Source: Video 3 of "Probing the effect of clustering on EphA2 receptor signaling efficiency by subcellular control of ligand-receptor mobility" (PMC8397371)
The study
The authors make micropatterned glass substrates that present the ligand ephrinA1 to the same living cell in two forms, free to diffuse in small supported lipid membrane corrals (mobile) or fixed on polymer (immobile), with RGD around them for cell spreading. They compare signalling from the receptor EphA2 on the two.

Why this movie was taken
It images single molecules of the adaptor protein Grb2 tagged with tdEos in a live transfected cell (MDA-MB-231 human breast cancer line) by TIRF microscopy, near the cell-substrate contact. A brief 405 nm exposure photo-switches a small number of tdEos molecules to the red channel, recorded at 20 frames per s; the video plays at real-time speed. The ephrinA1 regions were imaged in far red beforehand. The frames show red and green signals; the paper does not say what each display colour represents, and no labels, clock or scale bar are visible.

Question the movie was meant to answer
Where do single Grb2 molecules appear at the membrane, how long do they stay, and do mobile and immobile ephrinA1 regions differ?

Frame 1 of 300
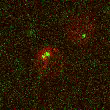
The system is the underside of a living breast cancer cell, where EphA2, a receptor tyrosine kinase, meets ephrinA1 on the glass. From other work, ligand binding drives EphA2 to oligomerize and phosphorylate its tail tyrosines, creating docking sites for SH2-domain proteins. Grb2, a cytosolic adaptor, can bind such sites directly or through other phosphoproteins, and its SH3 domains carry partners such as the Ras activator SOS. Unbound Grb2 diffuses too fast to form a sharp spot in a roughly 50 ms exposure, so a spot that stays put reports a molecule held at the membrane. The movie asks whether ligand mobility changes how often, and for how long, this happens.

Grb2 already appears to be docked at ligand-bearing contacts: two adjoining compact spots sit on one patch and a single spot on the other, with only a faint blur outside. I take the spots as Grb2 and the broader patches as ephrinA1, though the display channels are not identified. The ligand is concentrated along one side of the first patch, where the Grb2 sits, suggesting mobile ephrinA1 gathered with EphA2; the second, dimmer and more even, is probably immobile. One frame cannot give dwell times or establish a difference in recruitment.

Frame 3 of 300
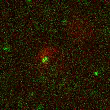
Grb2 is held at both ligand contacts across the first two exposures. The two neighbouring molecules on the concentrated ligand and the one on the more even patch keep their positions, so each hold lasts at least about 0.1 s. That is long enough to mean docking, since an unbound adaptor would be smeared by diffusion within one exposure. SH2-phosphotyrosine binding, on EphA2 or on proteins gathered with it, is the likely cause.

The third exposure should not be read as exchange. Every Grb2 signal changes at once, other spots appear outside both patches, and the ligand signal itself falls by about a third at both contacts in the same step. Independent molecules and a surface-bound ligand could not all do that in 50 ms. The exposure is a copy from another moment of the recording, so it shows nothing about unbinding here. Neither patch yet shows a longer hold.

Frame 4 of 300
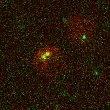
Grb2 stays held at both ligand contacts: the same two neighbouring molecules sit on the concentrated ephrinA1 and the same one near the edge of the more even patch, as in the first two exposures. The misplaced exposure lies between, so the simplest reading is that these molecules stayed bound throughout, now for about 0.2 s each, rather than leaving and being replaced in the same pattern.

The real change is away from the ligand. A single Grb2 has docked outside both patches, at a place that was empty in the first two exposures. It may bind phosphotyrosines at an integrin adhesion on RGD or on another receptor, so docking is not exclusive to EphA2. Both patches hold Grb2 through these exposures, so no difference in dwell time is established.

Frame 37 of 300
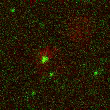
Grb2 is held at both receptor contacts for a second or more, much longer than a chance encounter. On the concentrated patch, one of the original pair keeps its position for about 1.5 s before it is lost, while its partner is lost after about half a second. Another molecule docks one to two spot widths from the partner's position and stays about 1.4 s, and a further one docks deeper for about 0.2 s. On the more even patch, Grb2 occupies one edge throughout, briefly doubled and shifting by up to a spot width, and a second molecule holds the opposite border for about 0.9 s. Such holds probably reflect SH2 docking, perhaps with rebinding among neighbouring phosphotyrosines; bleaching would cut them short.

Outside both patches, the newly docked Grb2 stays in place for about 1.15 s and is then lost, so long holds are not unique to EphA2. The final exposure, with a bright signal on the concentrated patch and nothing on the even one, is again misplaced; just before it both patches still hold Grb2. No mobility difference follows.

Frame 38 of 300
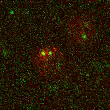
Grb2 is held at both receptor contacts, as it was just before the misplaced exposure. Two separate molecules sit near the places they held then on the concentrated patch, and one sits at the edge of the even patch, with a possible fainter second. A molecule outside both patches, far from the ligand, also stays put. The ligand signal is back at its usual level at both contacts, which confirms that nothing switched off and on in between.

Continuity is therefore the better reading: each of these molecules probably stayed bound for at least 0.1 s. The pair on the concentrated patch now sits farther from the outer side than the molecules that held it earlier. Grb2 thus recurs at several positions within the contact, as expected if it contains a field of phosphotyrosine sites on EphA2 or associated proteins. This step gives no mobility difference.

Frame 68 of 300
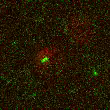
Grb2 docking on the concentrated patch rises and falls within about 1.5 s as individual molecules are held and replaced. Its two molecules give way to a tight group of three or more, the group thins to one, and the core is briefly almost empty. One molecule then docks about 0.15 s nearer the border, and the patch empties again. Crowded phosphotyrosine sites on clustered EphA2 would probably allow such turnover, though sparse photo-switching and bleaching also set the count. The bright cluster in the last exposure belongs to another moment and is not a new docking.

On the even patch, one Grb2 stays near an edge for almost another second while creeping one to two spot widths inward, ending a nearly continuous occupancy of about 2.9 s; a second lasts around half a second at the opposite border. The patch does not shift with it, so its receptor or scaffold may be somewhat mobile, or Grb2 may rebind nearby. Outside both patches, one Grb2 stays visible for over a second while wandering a few spot widths, as expected on a mobile membrane partner.

Grb2 is denser on the concentrated patch for part of the interval, but the longest hold is on the even one. The ligand signal persists when docked Grb2 is scarce.

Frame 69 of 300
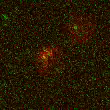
Grb2 is sparse at both receptor contacts, and little changes around this step. The concentrated patch carries only weak, poorly resolved signal, as it did just before the misplaced exposure, so few of its sites hold a switched-on molecule at this moment. One compact Grb2 signal lies inside the even patch, close to where a molecule made a visit shortly before, which may be a return to the same docking region or a new arrival.

Outside both contacts, the wandering Grb2 is still present, displaced by about one spot width from where it was before. A molecule that stays visible while moving is most simply carried by a mobile partner in the membrane. The apparent loss of a bright cluster here is not unbinding, because that cluster was never part of this sequence. No dwell time or mobility difference follows.

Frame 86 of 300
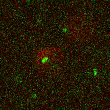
Grb2 is held longer on the concentrated patch than on the even one in this roughly 0.85 s stretch. Two separate molecules dock on the concentrated ligand within 0.15 s. The inner one lasts about 0.6 s. The outer site stays occupied for about 0.7 s without a break and its signal grows brighter, probably as a second Grb2 binds close beside it, which crowded phosphotyrosines on clustered EphA2 would allow. The apparent inward jump in the last exposure is a misplaced exposure, not movement of the receptor assembly.

On the even patch, Grb2 appears at two nearby positions for about 0.2 s in all, then almost none is resolved for the rest of the interval. Outside both contacts, the wandering Grb2 remains visible throughout, now shifting by only about a spot width, while others last only a few exposures. Sites other than EphA2 therefore also retain Grb2 this long, and with so few molecules, and bleaching possible, ligand mobility cannot yet be credited.

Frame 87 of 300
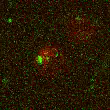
Grb2 remains strongly docked at the outer site of the concentrated patch, where it was before the misplaced exposure, so this site has now been held for about 0.8 s. The bright, slightly elongated signal suggests more than one molecule on closely spaced phosphotyrosines. A weaker Grb2 is still resolved just inside it, and another small signal has appeared across the patch.

The even patch holds at most a weak signal near one edge. Outside both contacts, the wandering Grb2 is still present, little displaced. No inward or outward movement of the EphA2 assembly is needed to explain these exposures. Whether the outer site holds the same molecule throughout or is kept filled by rebinding is unresolved, and no mobility difference follows.

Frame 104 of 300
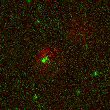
Grb2 is held much more persistently on the concentrated ephrinA1 than on the even patch in this roughly 0.85 s stretch. Its outer docking site stays occupied in every exposure that belongs here, for about 1.6 s counting the earlier part of the hold, while the signal splits, merges and shifts by up to about one spot width. Several Grb2 molecules probably share or rebind among closely spaced phosphotyrosines on clustered EphA2 or its partners. Another docks briefly near the far edge of the patch, and one closer to the outer site follows. The last exposure, with the bright signal farther inward, is again misplaced and shows no inward move.

The even patch shows only weak, passing Grb2 signals near its edge. Yet outside both contacts one Grb2 docks at the start and stays fixed for the whole interval, about 0.8 s, at the place another held early in the movie, while the wandering molecule persists, perhaps with a mobile receptor. The concentrated patch therefore holds more Grb2 here, but longer binding per molecule is not shown.

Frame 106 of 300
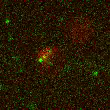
Grb2 stays docked at the outer site of the concentrated patch, unmoved from before the misplaced exposure, so this position has been filled for about 1.7 s. By the end a second, weaker Grb2 lies one to two spot widths farther inward, with a fainter one beyond it. Independent docking at neighbouring phosphotyrosines would look like this, and no exchange between an inner and an outer site has to be invoked.

Outside both patches, the fixed molecule keeps its place and the wandering one remains, consistent with stable docking away from EphA2. The even patch holds no clear Grb2, although its ligand is still there, so ligand alone does not guarantee a docked, switched-on molecule at a given moment. Two steps cannot show a mobility difference.

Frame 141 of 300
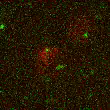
Grb2 finally leaves the outer site of the concentrated patch. It is held there for about another half second, weakens and is lost, ending roughly 2.3 s of near-continuous occupancy. After a short, almost empty stretch, one Grb2 docks one to two spot widths farther inward, close to where a member of the original pair sat, stays about 0.7 s and is lost. A new molecule then appears near the upper border. Docking positions reused by different molecules fit clustered phosphotyrosines, though blinking could mimic some returns. The bright, elongated signal in the middle of this stretch is another misplaced exposure.

The even patch recruits little: one bright visit at a border lasting a single exposure, then a molecule at the opposite edge over the last 0.25 s. Docking there is rarer here, which could reflect the ligand's density or arrangement as well as its mobility.

The longest holds are outside both contacts. The fixed Grb2 keeps its position for a further 1.45 s, making about 2.4 s, then is gone. The wandering one is traceable almost continuously toward the border of the field, probably on a mobile partner. Longer binding per molecule on concentrated EphA2 is therefore not shown.

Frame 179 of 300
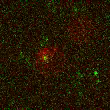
Grb2 docks most steadily on the even patch this time, while on the concentrated patch it moves among several sites. Near one edge of the even patch, Grb2 is present for about another second, about 1.3 s in all, with a small early shift, and is then almost absent for the last 0.8 s. A second molecule joins it for only about 0.1 s. One molecule on an EphA2 phosphotyrosine or partner protein is the simplest reading, although bleaching could have ended it.

On the concentrated patch, Grb2 holds an upper site for about 0.6 s, with a weaker neighbour at first. It then leaves the core without a clear spot for about 0.4 s, reappears brightly nearby for about 0.3 s, is lost, and finally docks at the inner site that another molecule held in the previous interval. Exchange among crowded phosphotyrosines, some of them reused, would look like this.

Outside both patches, one Grb2 docks and holds for the last 0.6 s, and the earlier fixed site close to it fills again for the last 0.3 s. No mobility-dependent dwell time is established.

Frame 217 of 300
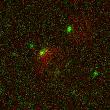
Grb2 is held for more than a second at both receptor contacts, but its longest hold is again elsewhere. On the concentrated patch, the molecule that docked at the end of the last interval keeps its place for about another 1.2 s. Grb2 then holds a site nearer the border for about half a second, gives way to weak signals, and ends as a bright, elongated signal, probably two or more molecules. Loss and redocking among crowded phosphotyrosines would explain this, though movement of an EphA2 assembly remains possible.

The even patch holds little Grb2 at first. One molecule then docks at its border and is present in every exposure for the last 1.05 s, so fixed ligand does not rule out long holds, if that border site belongs to EphA2.

Away from both, one Grb2 stays at its site for all of the roughly 1.9 s, while its neighbour is lost after about 1.5 s. Adhesion proteins may provide such stable docking. These holds still show no effect of ligand mobility, and bleaching or rebinding could alter their lengths.

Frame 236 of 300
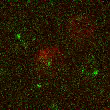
Grb2 occupancy falls at both receptor contacts over this roughly 0.95 s, while its hold elsewhere continues. On the concentrated patch, the bright, probably multi-molecule signal is lost within 0.15 s. Grb2 then makes only short visits, near the outer edge, in the core and finally at the inner side. Sites probably remain available, but few switched-on molecules dock, and each leaves or bleaches within about 0.2 s.

On the even patch, the border molecule stays 0.25 s more, ending a hold of about 1.3 s. A weaker Grb2 returns there late for about 0.15 s and is lost again, suggesting a reusable docking site, although tdEos blinking could do this.

Away from both, the fixed site stays occupied, making just over 3 s. If that is one molecule, bleaching need not always end holds within a second, so some shorter ones may be true unbinding. Serial rebinding there remains possible, and neither contact shows a mobility effect.

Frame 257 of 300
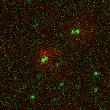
Grb2 occupancy recovers at both receptor contacts, so the last interval's fall was not a lasting loss of docking sites. On the concentrated patch, one position is filled for about 0.8 s, close to the core site used several times before, while its neighbours change: a second Grb2 sits deeper for at least 0.2 s, then another docks toward the outer side, and the interval ends with a tight pair. One steady molecule beside exchanging ones would fit crowded phosphotyrosines, though serial rebinding is possible.

The even patch now nearly reaches the same count. Grb2 uses three positions, one of them well inside the patch, two of them revisited after gaps, and the inner one stays filled for the last 0.6 s. Fixed ligand can therefore also support close, reusable docking, or blinking mimics the returns.

Outside both patches, the long-held site persists, making over 4 s. Another Grb2, probably one molecule, drifts several spot widths in about a second, as expected on a mobile membrane partner. No mobility difference emerges.

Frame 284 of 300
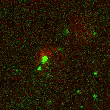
Grb2 now holds far better on the concentrated patch than on the even one, one of the clearest contrasts so far. The tight pair keeps its place and orientation for about 1.35 s, and one member may continue the earlier hold, making over 2 s. If this ligand is mobile, the receptor assembly beneath it has probably become almost stationary, with close phosphotyrosines retaining Grb2 or letting it rebind. By the end the signal is larger and brighter, probably from another molecule docking there, and a separate Grb2 appears beyond it toward the outer edge.

On the even patch, both bright molecules are lost within 0.2 s. About a second later Grb2 returns to the inner of their positions for a single exposure, and otherwise only weak signals appear near the border. That site is therefore probably still available, but hardly used. Fresh photo-switching could contribute to the late gains, since Grb2 also appears elsewhere, while bleaching could explain the losses.

Outside both, the long-held site stays filled, making over 5 s, so prolonged holding still need not depend on clustered EphA2. One such interval cannot establish a mobility effect.

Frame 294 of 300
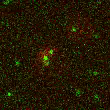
Grb2 exchanges around a persistent core on the concentrated patch. The bright, probably multi-molecule signal stays in place whenever sampled for this 0.5 s, but ends smaller, with a weaker signal beside it. One or more molecules have probably unbound or bleached while others remain, as expected if crowded phosphotyrosines are occupied independently. The separate outer Grb2 lasts at least 0.25 s before it is lost, while another docks within 0.1 s at the inner side and holds for at least 0.4 s.

The even patch recovers too. A weak signal at one border becomes compact late on, then Grb2 appears about one spot width farther inward, either a replacement or a shift with its partner. Another stays near the opposite border throughout while fading, so the contrast in my last note was already partly transient.

Outside both, one site, probably the long-held one, remains occupied, approaching 6 s. Again, the patches differ in local crowding more clearly than in dwell time.

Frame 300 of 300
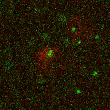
The long-held core on the concentrated patch finally lets go, and Grb2 docking shifts to the inner side. The weak neighbour is lost first; one exposure later the bright core, occupied without a break for over 2 s, drops to a faint trace. The inner, even-patch and two outside molecules remain, so this looks like local unbinding or bleaching rather than a recording break. The inner Grb2 dims, recovers, and by 0.2 s has a close neighbour. The pair then merges with a different orientation, probably through exchange or small movements among crowded phosphotyrosines.

On the even patch, Grb2 keeps one site inside the border throughout, while the opposite border holds a weaker, fluctuating signal. Another molecule appears at the edge in the last exposure. Broad, faint signals nearby are probably fast-moving Grb2.

Two outside sites also stay filled. Overall, Grb2 docks repeatedly at both ligand contacts and elsewhere, about twice as often on the concentrated patch, but this movie alone shows no consistent mobility effect on how long each molecule stays.

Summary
EphrinA1 on the glass engages EphA2 on the cell's underside. From other work, EphA2 autophosphorylation rises with oligomer size (PMC9512837), and SH2 proteins rebind among clustered phosphotyrosines, which lengthens their stay (PMC4841779). Compact spots report cytosolic Grb2 held at the membrane.

Over about 15 s, Grb2 docked repeatedly at two contacts. In one, ephrinA1 is swept into a crescent within a round corral, as expected of mobile ligand; the other is an even disc, as expected of immobile ligand. The authors' companion Grb2 recording shows both patterns. At the start two molecules held the first and one the second, some for 1.5 s or more. From 3.6 to 5.9 s Grb2 held the outer side of the crescent while the even disc was nearly empty; from 7 to 8 s the even disc held the steadier molecule. Docking was sparse at both by 11 to 11.8 s and recovered by 12.3 s. A core on the crescent then held for over 2 s until 14.75 s. Seven exposures (frames 3, 37, 68, 86, 104, 123 and most of 140) are copies from 13.1 to 13.5 s, so the abrupt switches at those moments are not events.

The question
The movie answers partly. Grb2 appears at both ligand contacts and at other membrane sites. Visits are roughly twice as frequent on the concentrated patch: about 1.6 resolved molecules per exposure against 0.8, and 47 against 22 visits of 0.1 s or more, with ligand signal about 1.5 times higher. How long each visit lasts does not differ: mean 0.43 and 0.47 s, longest 2.4 and 2.9 s. A twofold difference would probably have shown, a smaller one would not. Outside both, one site stayed filled for over 6 s. Mobile ligand may therefore gather more docking sites rather than hold each Grb2 longer, but this is one patch of each presumed type, and bleaching, blinking, rebinding, crowding and sparse photo-switching affect the counts. Many molecules across many cells are needed.

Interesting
1. Grb2 fills one site outside both patches three times (0.2 to 1.3 s, 4.4 to 6.7 s, and 8.7 s to the end), to within a small fraction of a spot width, with empty gaps of 2 to 3 s between. This could be an adhesion hub that recruits new molecules. Recurrence is nearly certain, identity is not. Test: image paxillin alongside Grb2 and inhibit FAK or Src.

2. On the mobile-type patch, about 83% of docked Grb2 lies over the brightest quarter of the ligand, and one core position is used at the start, near 6 to 7 s, near 9 to 10 s and from 12 s on. On the even patch about half does. Gathered EphA2 probably concentrates the docking sites; Grb2-Grb2 contacts, which help condense phosphorylated EGFR tails in vitro (PMC9181613), could add to retention. The pattern is fairly certain, the cause is not. Test: image phosphotyrosine and EphA2 with Grb2, and compare an SH2-dead Grb2 and a Y160 mutant.

3. Outside the ligand, Grb2 is held in two ways: fixed in place, or wandering. One wandering signal can be followed almost without a gap for nearly 6 s (1.7 to 7.5 s) over several spot widths. It may ride a mobile receptor or vesicle, or be several molecules in succession. Test: track Grb2 together with candidate receptors and an endocytic marker.

